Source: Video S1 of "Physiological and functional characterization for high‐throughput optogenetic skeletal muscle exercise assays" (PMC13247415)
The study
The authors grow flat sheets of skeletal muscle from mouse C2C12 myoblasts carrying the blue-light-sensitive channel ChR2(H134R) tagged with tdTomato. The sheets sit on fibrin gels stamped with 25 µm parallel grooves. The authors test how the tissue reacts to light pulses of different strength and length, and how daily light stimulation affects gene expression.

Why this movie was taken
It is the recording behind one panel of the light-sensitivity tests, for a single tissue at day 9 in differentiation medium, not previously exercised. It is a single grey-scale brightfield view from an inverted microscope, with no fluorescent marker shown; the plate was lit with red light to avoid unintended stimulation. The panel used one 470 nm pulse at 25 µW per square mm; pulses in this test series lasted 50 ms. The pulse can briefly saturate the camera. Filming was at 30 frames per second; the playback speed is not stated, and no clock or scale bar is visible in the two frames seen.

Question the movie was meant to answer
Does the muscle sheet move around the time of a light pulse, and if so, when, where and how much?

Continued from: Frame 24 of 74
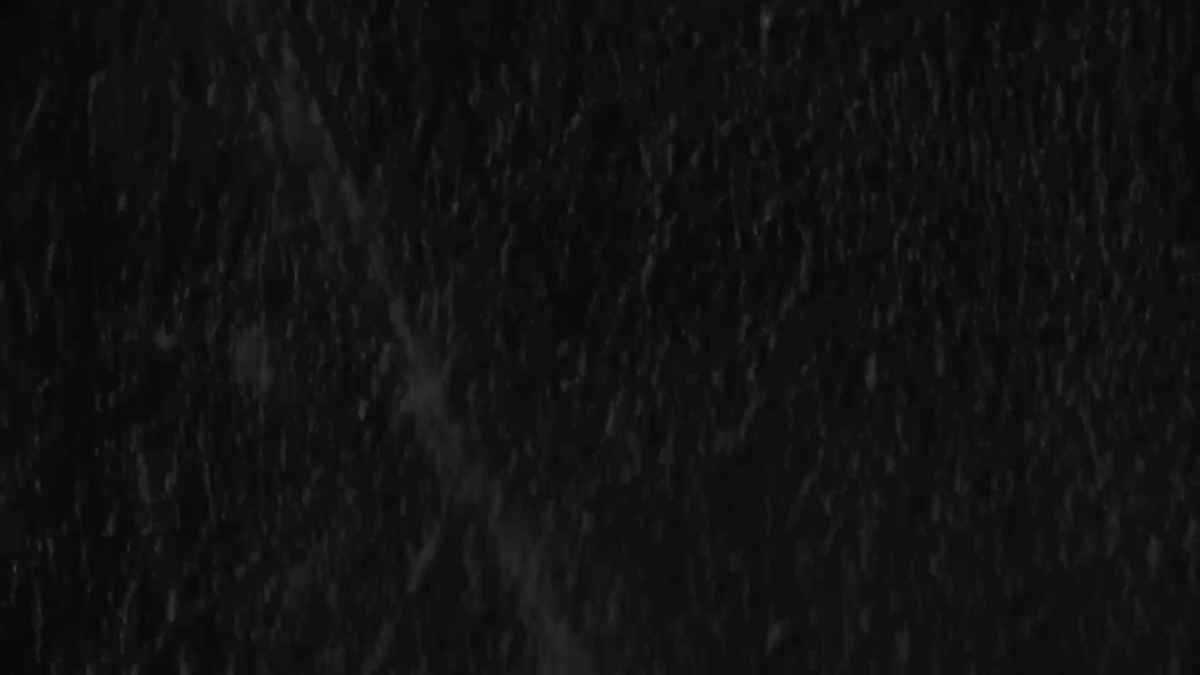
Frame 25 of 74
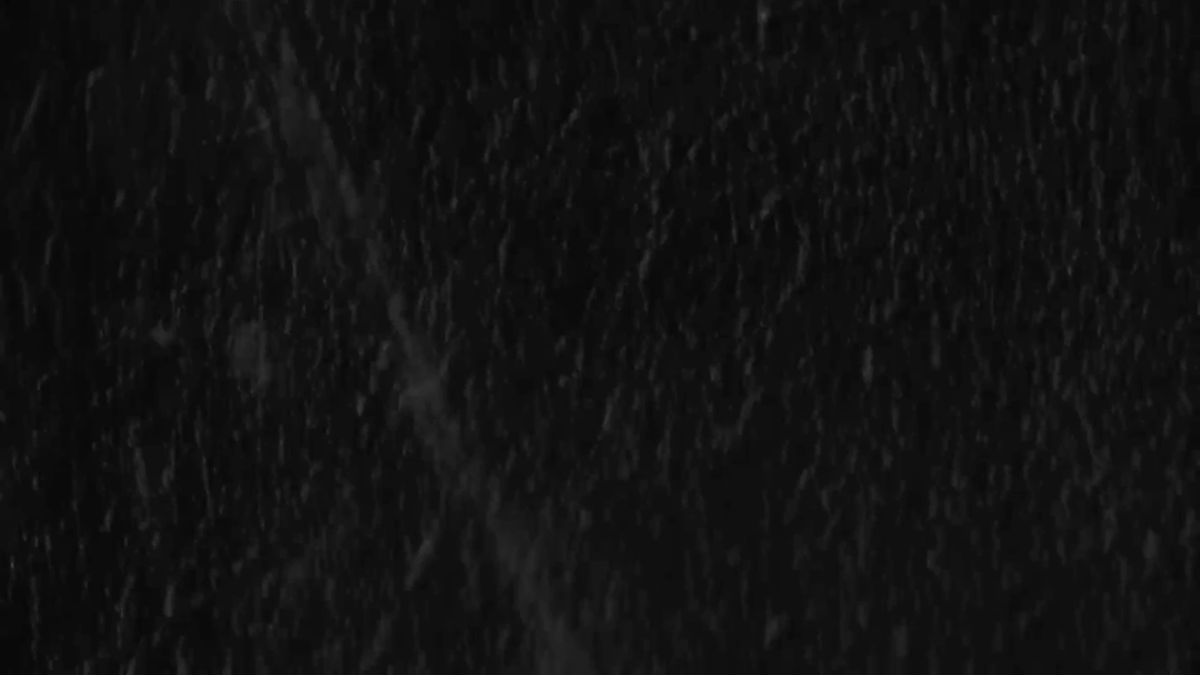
The muscle sheet continues to relax about 0.33 s after pulse onset, if playback keeps the camera rate. The small rounded cell, the rounded patch and the myotube edges on both sides of the oblique band move further back along the myotube axis, leaving less than a fifth of the peak displacement. This step is smaller than the last, so the recoil is slowing as the sheet nears its starting place.

Beyond the band, landmarks that had been drawn together separate again, and the central shortening falls to about 0.2%. This is what fibres regaining length would show as calcium falls and cross-bridges detach, and it is not expected of a moving plate.

The return does not retrace the outward path. The sheet now lies slightly to the opposite side of its pre-pulse position, by about a tenth of the peak displacement. This may be an overshoot of the viscoelastic gel, or neighbouring fibres letting go at different times.

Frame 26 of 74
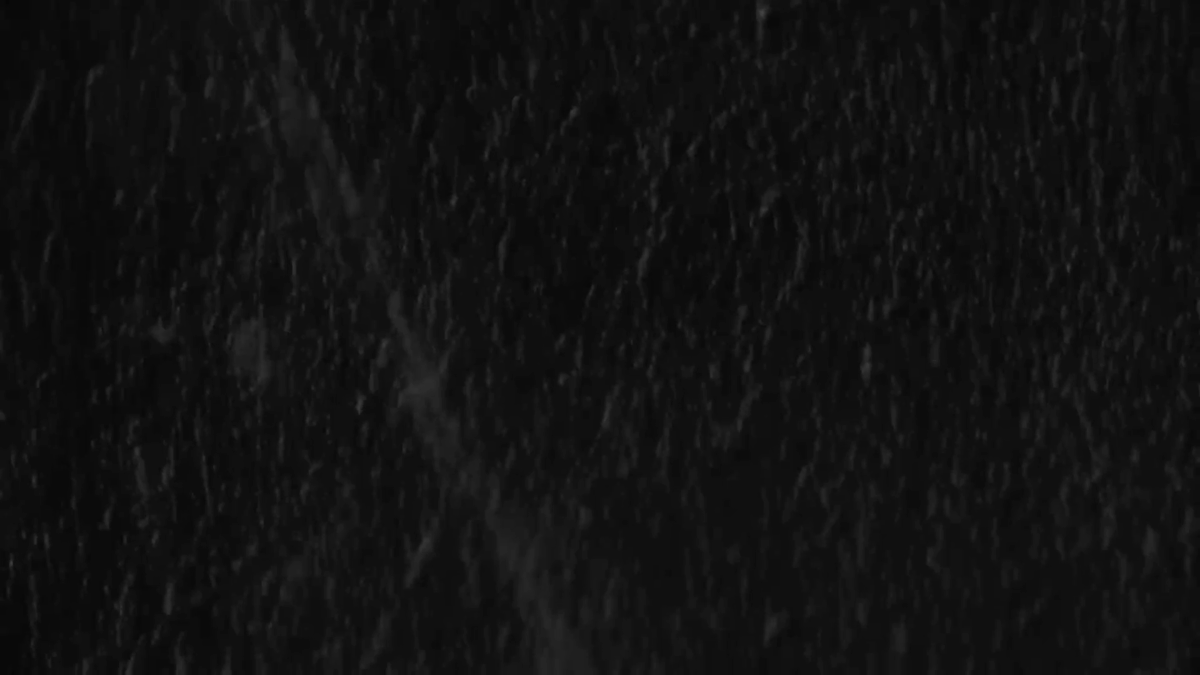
The muscle sheet completes its return along the myotube axis about 0.37 s after pulse onset, if playback keeps the camera rate. The small rounded cell, the rounded patch, the oblique band and the bent myotube edges beyond it make one more small step back, and most of the sheet now lies close to its pre-pulse axial position. The shortening beyond the band has fallen to about 0.1%, close to the limit of what can be measured. Most cross-bridges have probably detached, with SERCA having returned much of the calcium.

The sheet is not yet fully back in place. Across the whole field it remains displaced sideways, to the side opposite its contraction, by about an eighth of the peak movement. The sideways part grew slightly during this frame while the axial part vanished, so the two recover on different schedules. A viscoelastic gel settling after being dragged would do this, as would uneven release among the fibres, and the movie does not separate them.

Many edges look slightly crisper, which could be less motion blur or compression renewing detail.

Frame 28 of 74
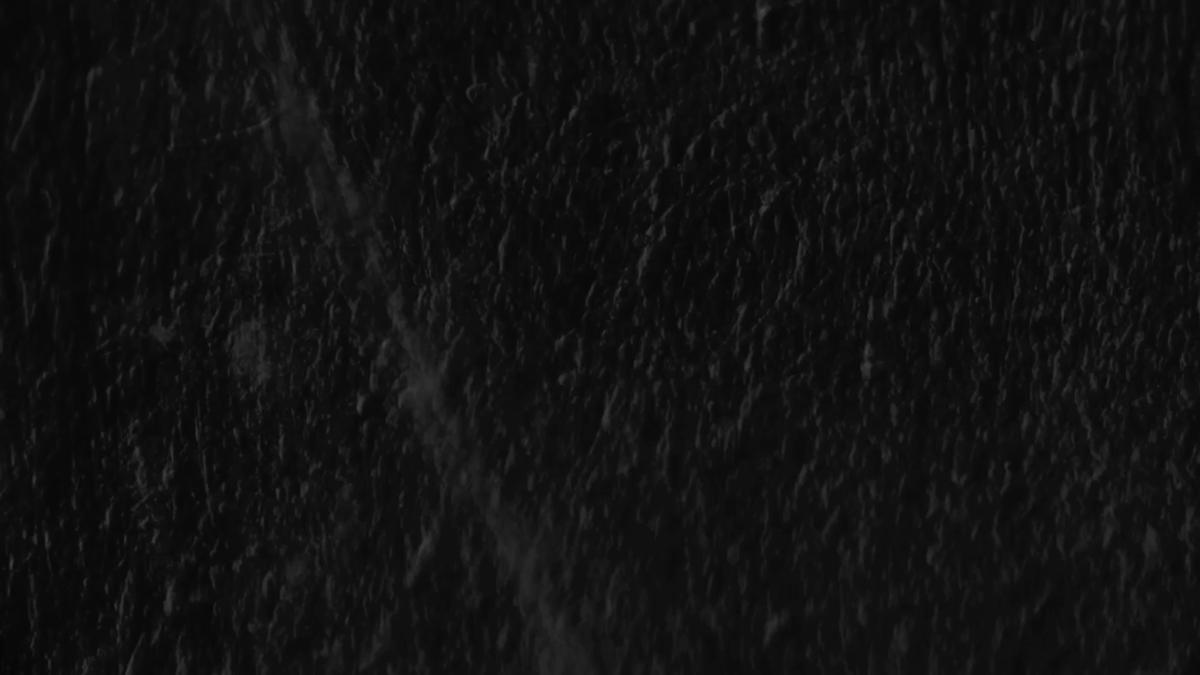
The muscle sheet holds nearly still from frame 26 to 28, about 0.43 s after pulse onset if playback keeps the camera rate. The small rounded cell, the rounded patch, the oblique band and the bent myotube edges beyond it keep their places, with the axial return complete to within a few percent of the peak movement. Fibre shortening is therefore essentially over, and SERCA has probably returned most of the calcium.

The sheet still lies slightly to the opposite side of its pre-pulse position, by the same eighth of the peak displacement as at frame 26. With the axial pull gone, this leftover offset is more likely gel that has not settled than continuing contraction, though weak tension across the fibres could hold it there.

Edges sharpen abruptly at frame 28 although nothing moved just before, which points to compression renewing detail. The finer texture is therefore not evidence that fibres changed shape.

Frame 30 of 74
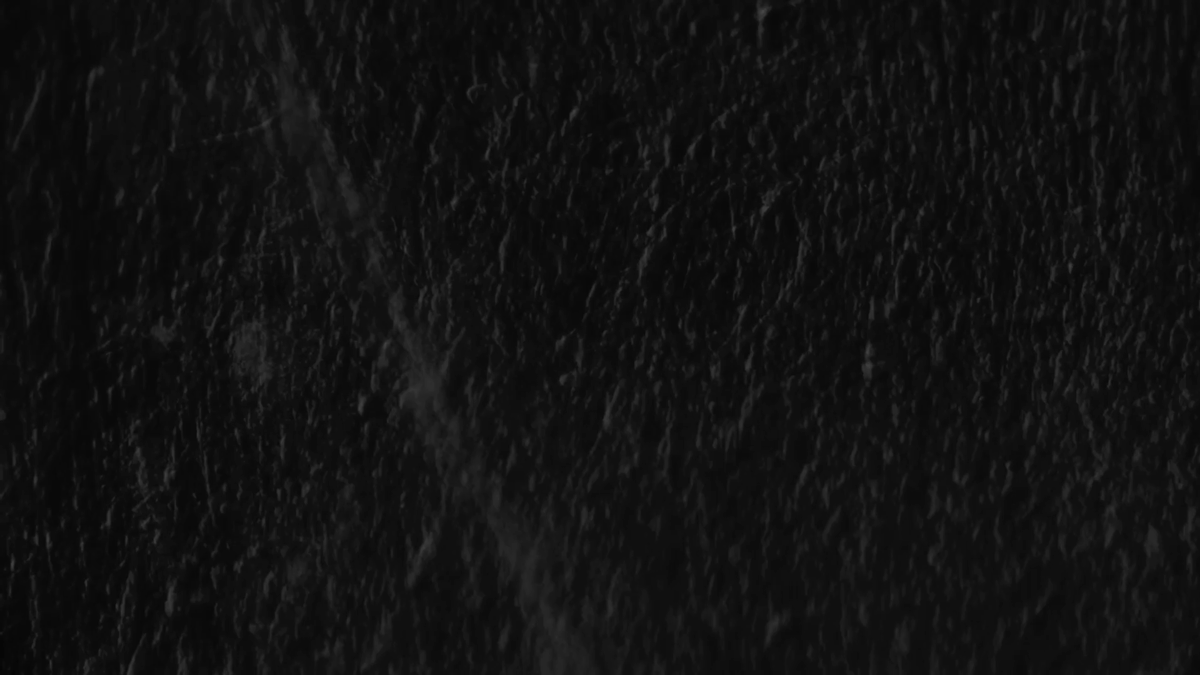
The muscle sheet creeps sideways toward its pre-pulse position, about 0.5 s after pulse onset if playback keeps the camera rate. Over these two frames the whole field, including the oblique band and the myotube edges on both sides of it, gives back about half of the small sideways offset left after the twitch. Nothing moves along the myotube axis, so the fibres neither shorten again nor lengthen further.

A slow, smooth recovery with no axial component fits fibrin and its attached cells settling after the pull has ended better than cross-bridge activity. It is slower than the axial recoil, as a viscoelastic gel would be once the driving strain is gone. Calcium is probably back near resting level by now, though this cannot be seen.

There is no sign of a second contraction, so the pulse has not set off visible repetitive twitching so far.

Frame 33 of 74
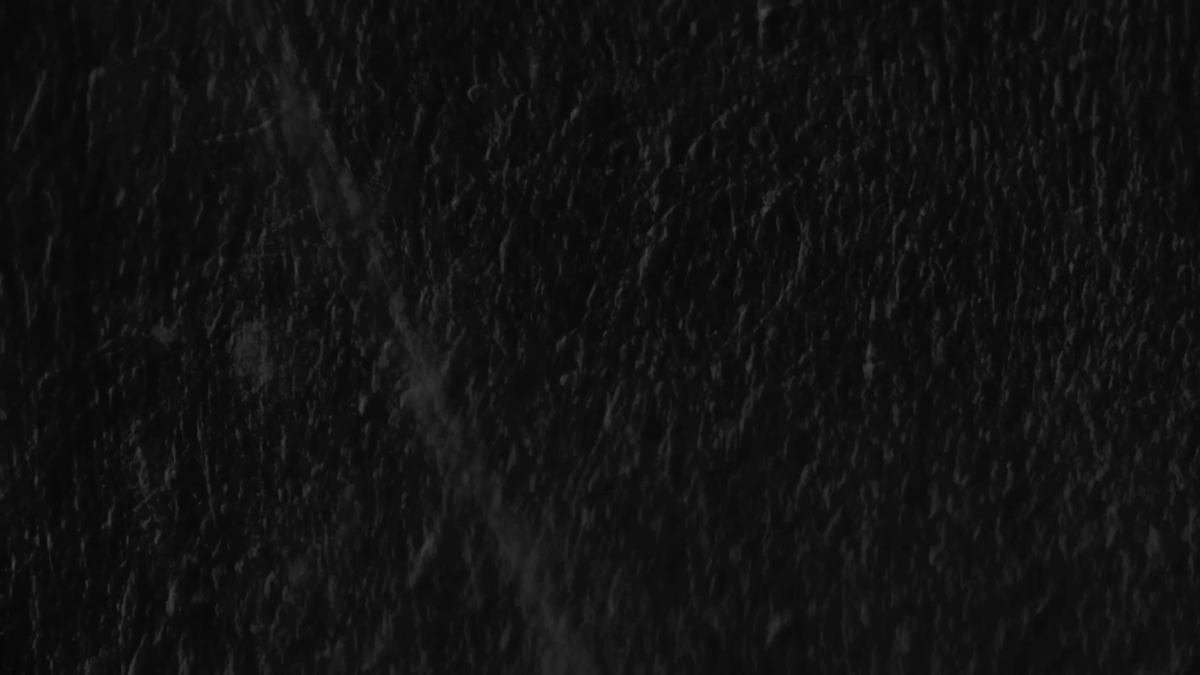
The muscle sheet has almost regained its starting position by about 0.6 s after pulse onset, if playback keeps the camera rate. The sideways creep continues but slows, and the small rounded cell, the rounded patch and the myotube edges on both sides of the oblique band now lie within about 2% of the peak movement from where they began. Nowhere in the field is there local shortening, only faint flicker in contrast.

A fast axial pull, a recoil of about 0.2 s and then this slow sideways tail make up one complete cycle after one pulse, as expected of a single evoked twitch on an elastic, slightly viscous gel. If so, ChR2 has long since closed and SERCA has brought calcium low enough to keep cross-bridges mostly detached. The fibres could probably respond to light again by now, but no second pulse has appeared to test that.

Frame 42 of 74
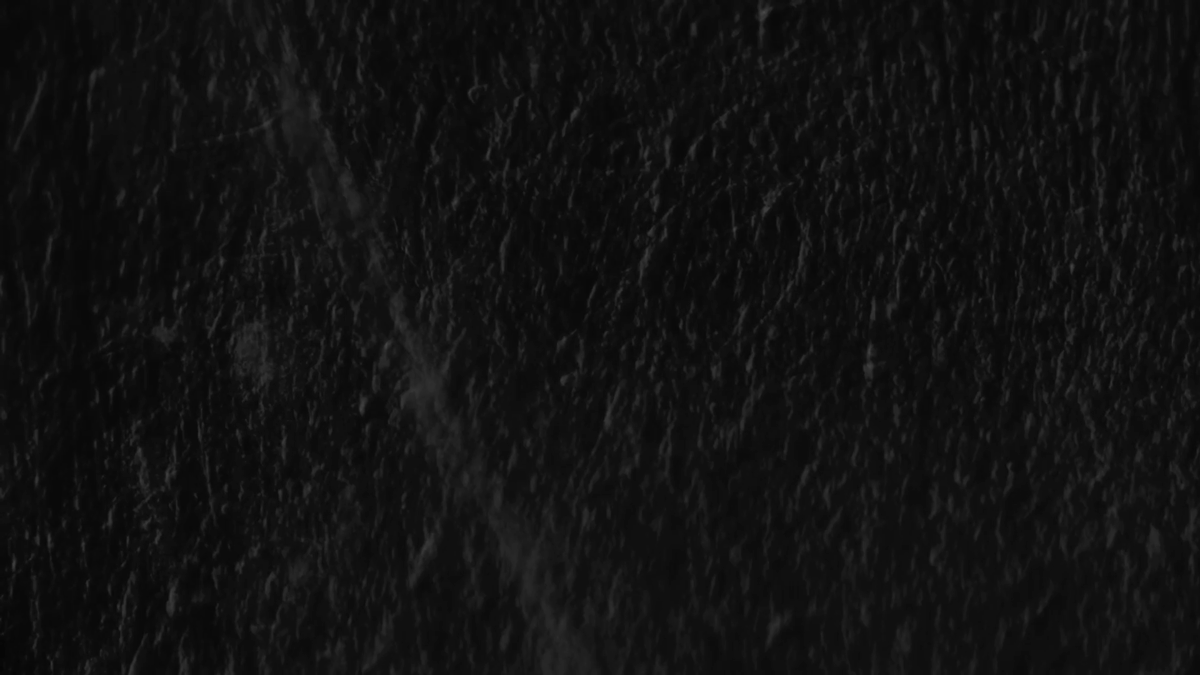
The muscle sheet finishes settling and then stays at rest, to about 0.9 s after pulse onset if playback keeps the camera rate. The last trace of the sideways offset disappears by about frame 35, after which the small rounded cell, the rounded patch, the long thin edge below it and the myotube edges beyond the oblique band keep their pre-pulse places, with changes in contrast no larger than flicker.

The return to the starting position means the twitch stretched the fibrin elastically and left no visible creep, and that the fibres hold no more tension than before the pulse. Calcium is probably back near resting level, although a steady baseline tension present before and after would not show. Nor does any group of fibres visibly twitch on its own, so one pulse has not left the tissue firing repeatedly.

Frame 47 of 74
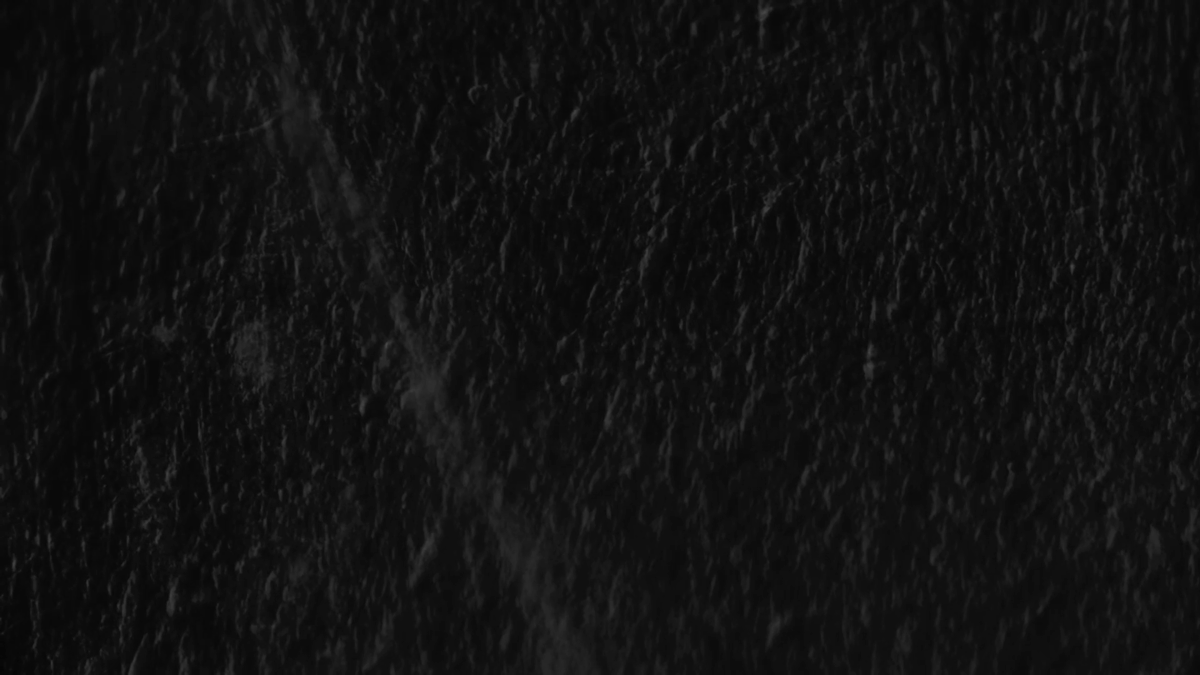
The muscle sheet does not visibly contract over these five frames, about 1.1 s after pulse onset if playback keeps the camera rate. The small rounded cell, the rounded patch, the bright spindle-shaped landmark beyond the oblique band and the bent myotube edges near it keep their places. Only a faint nudge, a few percent of the twitch and with no local shortening, passes through the field, more like vibration of the plate than muscle.

The only contraction seen so far therefore sits in a brief window after the light, with stillness on both sides. That makes frequent spontaneous beating an unlikely source, and other workers report negligible spontaneous activity in C2C12 cells (PMC10640616). The fibres are probably repolarised, with calcium held in the sarcoplasmic reticulum, but a steady low-level tension against the fibrin would look equally still.

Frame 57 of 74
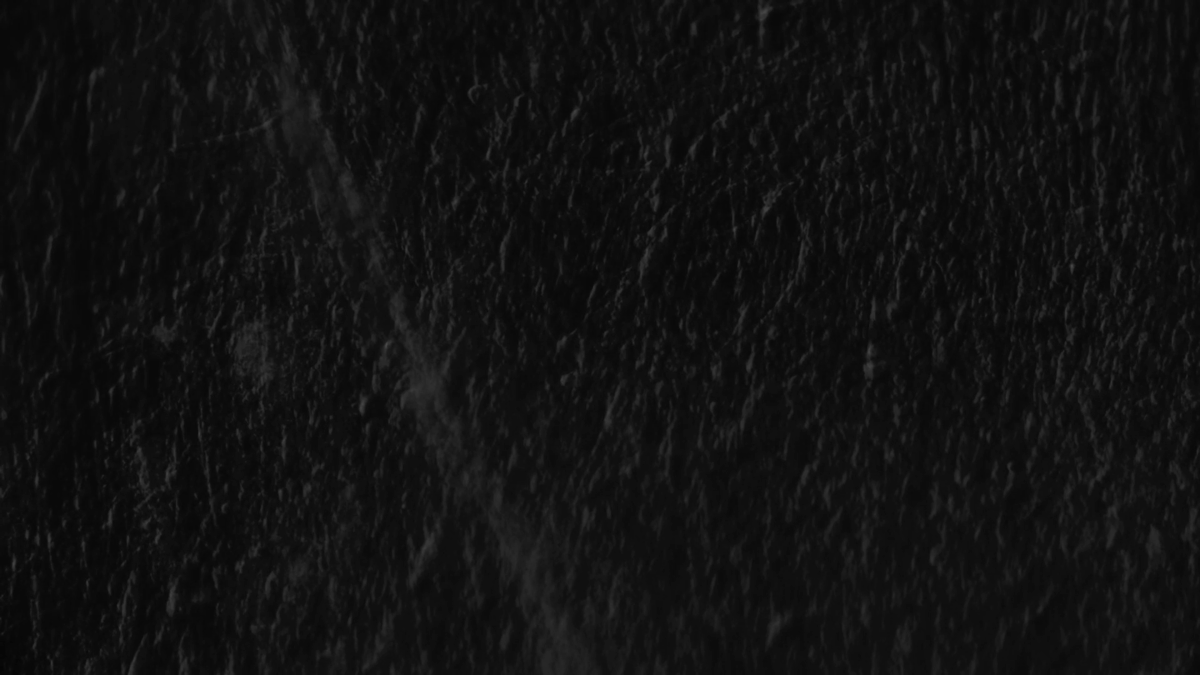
The muscle sheet does not visibly move over these ten frames, up to about 1.4 s after pulse onset if playback keeps the camera rate. The spindle-shaped landmark and the bent myotube edges beyond the oblique band, the small rounded cell and the rounded patch all hold their places. The differences between frames are only faint flicker, with no local shortening.

The full rest that began near frame 35 now lasts about 0.7 s, so any regular sheet-wide beating large enough to see would have to be slower than about once a second. With no second flash, the fibres have had no visible new trigger, and they are probably repolarised with calcium held in the sarcoplasmic reticulum. Lying at their pre-pulse positions, they show no lasting contracture after the twitch.

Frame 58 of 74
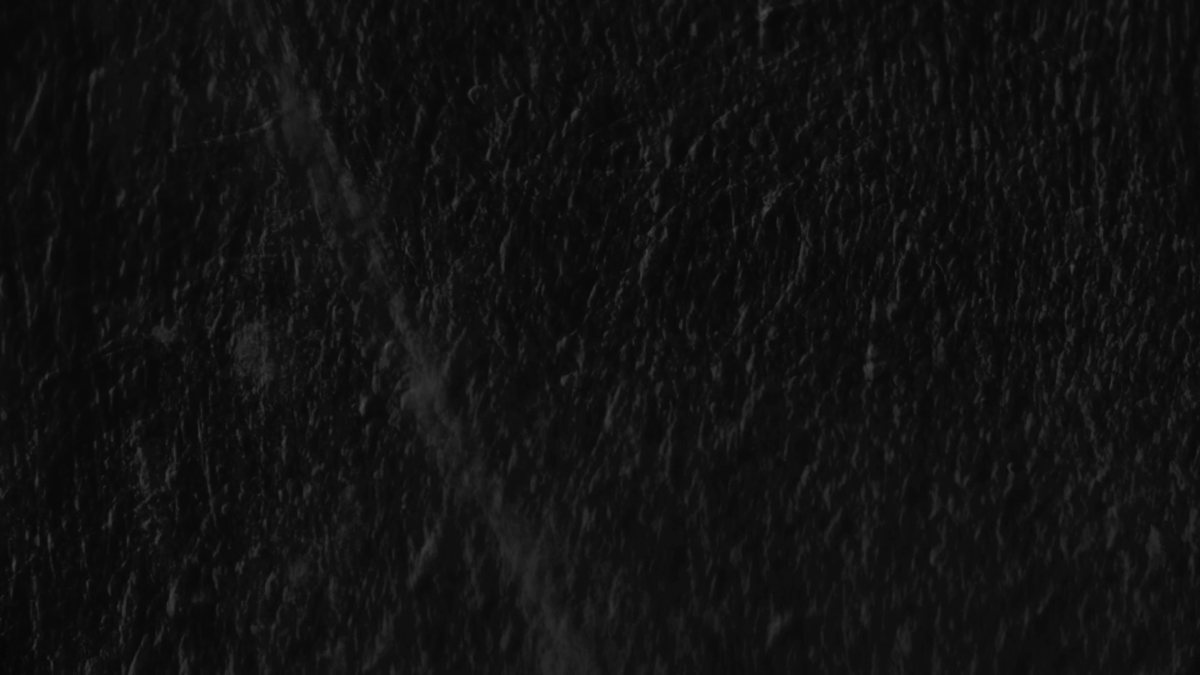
The muscle sheet does not visibly contract over this single frame, about 1.4 s after pulse onset if playback keeps the camera rate. The spindle-shaped landmark, the bent myotube edges near it, the small rounded cell, the rounded patch and the oblique band shift together by only about 3% of the earlier twitch, with no part of the tissue shortening relative to another. Here the band moves as much as its surroundings, unlike during the twitch, so this is a small vibration of the plate or a video effect and not fibres pulling.

With no second flash, the myotubes have no visible new trigger, and they are probably still repolarised with calcium held in the sarcoplasmic reticulum.

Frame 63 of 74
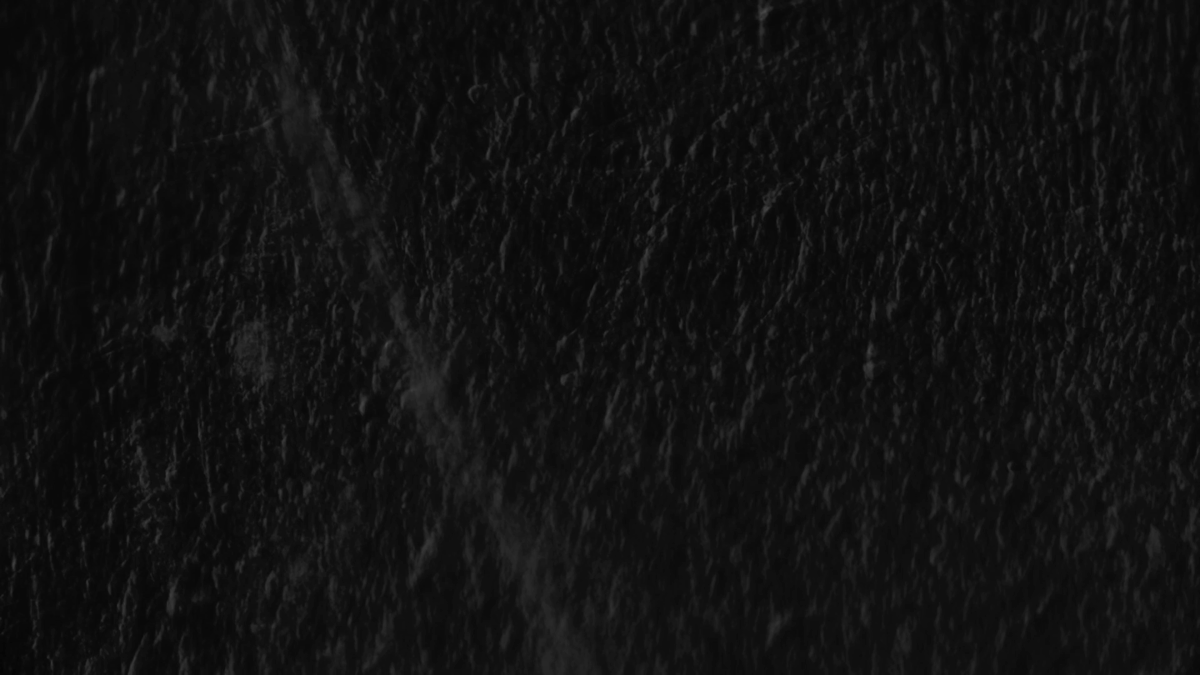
The muscle sheet stays at rest over these five frames, to about 1.6 s after pulse onset if playback keeps the camera rate. The long thin edge beneath the rounded patch, the myotube edges against the oblique band, the band itself and the spindle-shaped landmark beyond it all keep their places, and the tiny shared shift of frame 58 fades. The remaining differences are faint flicker, with no local shortening along the myotube axis.

The tissue has now been fully settled for about 0.9 s without a second flash, so the fibres show neither a delayed contraction nor visible after-twitches following the single pulse. Myotubes are probably repolarised, with ChR2 closed and SERCA keeping calcium low, though a constant tension balanced by the fibrin would look just as still.

